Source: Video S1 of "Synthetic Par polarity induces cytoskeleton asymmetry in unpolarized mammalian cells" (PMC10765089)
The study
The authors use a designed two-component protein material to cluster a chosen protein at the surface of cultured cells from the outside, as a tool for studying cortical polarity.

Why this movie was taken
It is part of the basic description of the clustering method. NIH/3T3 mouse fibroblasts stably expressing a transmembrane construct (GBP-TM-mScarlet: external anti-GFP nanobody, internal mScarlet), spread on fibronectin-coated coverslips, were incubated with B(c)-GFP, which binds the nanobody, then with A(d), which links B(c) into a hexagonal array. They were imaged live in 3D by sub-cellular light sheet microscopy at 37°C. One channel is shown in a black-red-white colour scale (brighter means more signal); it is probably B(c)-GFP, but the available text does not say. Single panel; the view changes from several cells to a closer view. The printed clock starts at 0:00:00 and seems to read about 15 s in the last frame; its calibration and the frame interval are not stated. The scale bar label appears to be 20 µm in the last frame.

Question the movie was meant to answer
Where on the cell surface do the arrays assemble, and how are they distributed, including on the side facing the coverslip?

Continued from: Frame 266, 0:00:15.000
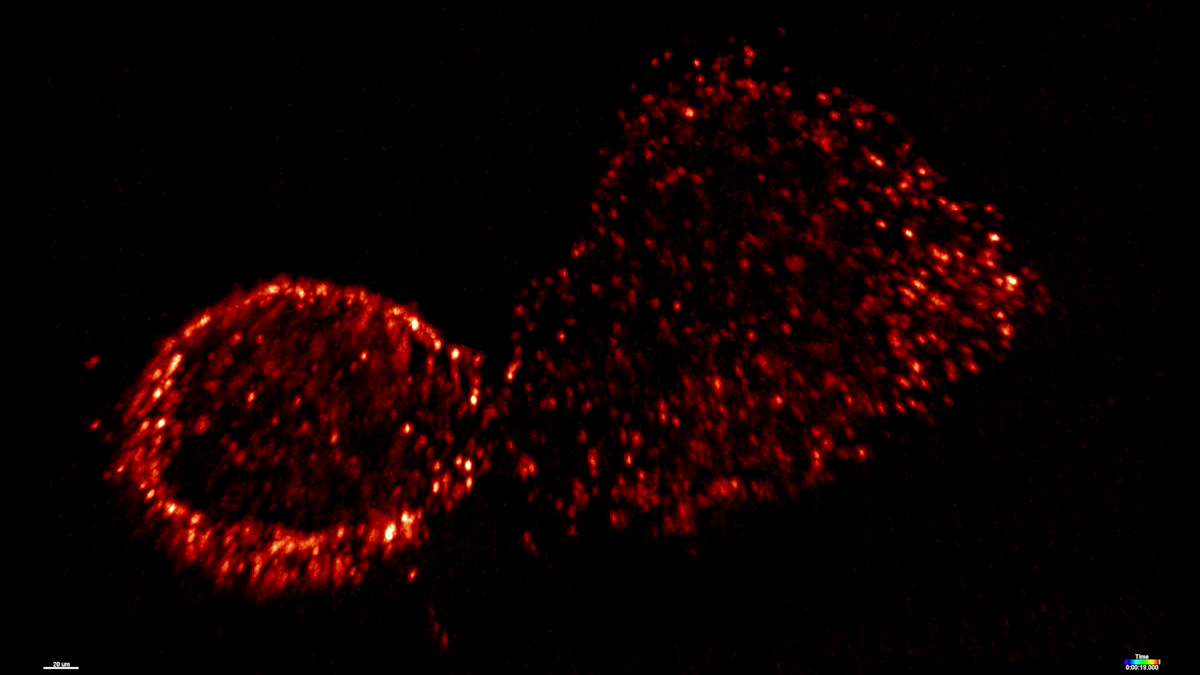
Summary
These fibroblasts display an external anti-GFP nanobody that holds B(c)-GFP at the plasma membrane. A(d) then links neighbouring B(c) units into hexagonal arrays, gathering mobile receptors into patches. Through clock 3 the signal, probably B(c)-GFP, was mostly fine speckle or continuous rim, and continuous along thin processes. Spots brightened on the processes at 3, and at 4 to 5 discrete puncta appeared on the cell bodies, as expected for a soluble linker arriving from the medium. Margins led and centres followed, until about clock 9 on the left spread cell, while the rounded cell's rim broke into beads. After 12 puncta and membrane faded together on that spread cell, which fits bleaching of a settled pattern; the compact pair's upper cell clustered late and weakly. Outlines barely changed, so clustering caused no obvious contraction or spreading. The rest, at 18 and then 19, is rotation and enlargement of a nearly fixed state. Neither calibration looks safe: the clock advances one unit per recorded volume, and the printed scale bars would make the rounded cell about 200 µm wide, implausible for a fibroblast, so I give no rates or sizes.

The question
Largely answered. Arrays assemble as many separate puncta over all visible surfaces: rims and side walls, thin processes and the spread cells' footprints. As the volume tilts at 18 and 19, puncta sort by height. About half of those on the central faces of the left rounded cell and the pair's lower cell lie at the level of isolated spots outside or of the spread cell's base, so arrays very likely occupy the adherent side. The spread cell carries arrays both on that base and on a low mound above it. The rounded cell's roof lies outside the imaged volume, which removes one alternative source. Its base looks sparser than the wall, but slant and axial blur exaggerate that. This agrees with the report that clusters spread uniformly over adhered interphase cells [PMC7617542]. No adhesion marker confirms the contact, and the movie cannot show whether basal arrays formed there or moved in.

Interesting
1. Clustering reached cell margins before centres: on the rounded cell the outer face sharpened one or two clock steps after the rim, and the spread cell's centre lagged its edge. Slow entry of A(d) under the cell would do this. Confidence is moderate, since overlapping surfaces blur centres and the pair's lower cell shows no clear lag. Test: TIRF with labelled A(d), timing its arrival and clustering from edge to centre.

2. An array-poor crescent persists just inside the rounded cell's wall, including where no wall overlies it. Tight adhesion may limit array growth or movement there; poor protein entry is less likely, because more central arrays exist. Confidence is low to moderate, since a hollow between surfaces could look similar. Test: TIRF with paxillin and labelled A(d), on fibronectin and on weaker substrates.

3. Arrays crowd at the spread cell's tapered end, mostly at base level, less evidently so before clustering. Membrane or cortical flow could concentrate large arrays there, or the end may simply be thin, with both surfaces overlapping. Confidence is low. Test: compare a uniform membrane dye, track arrays, and inhibit actomyosin flow.

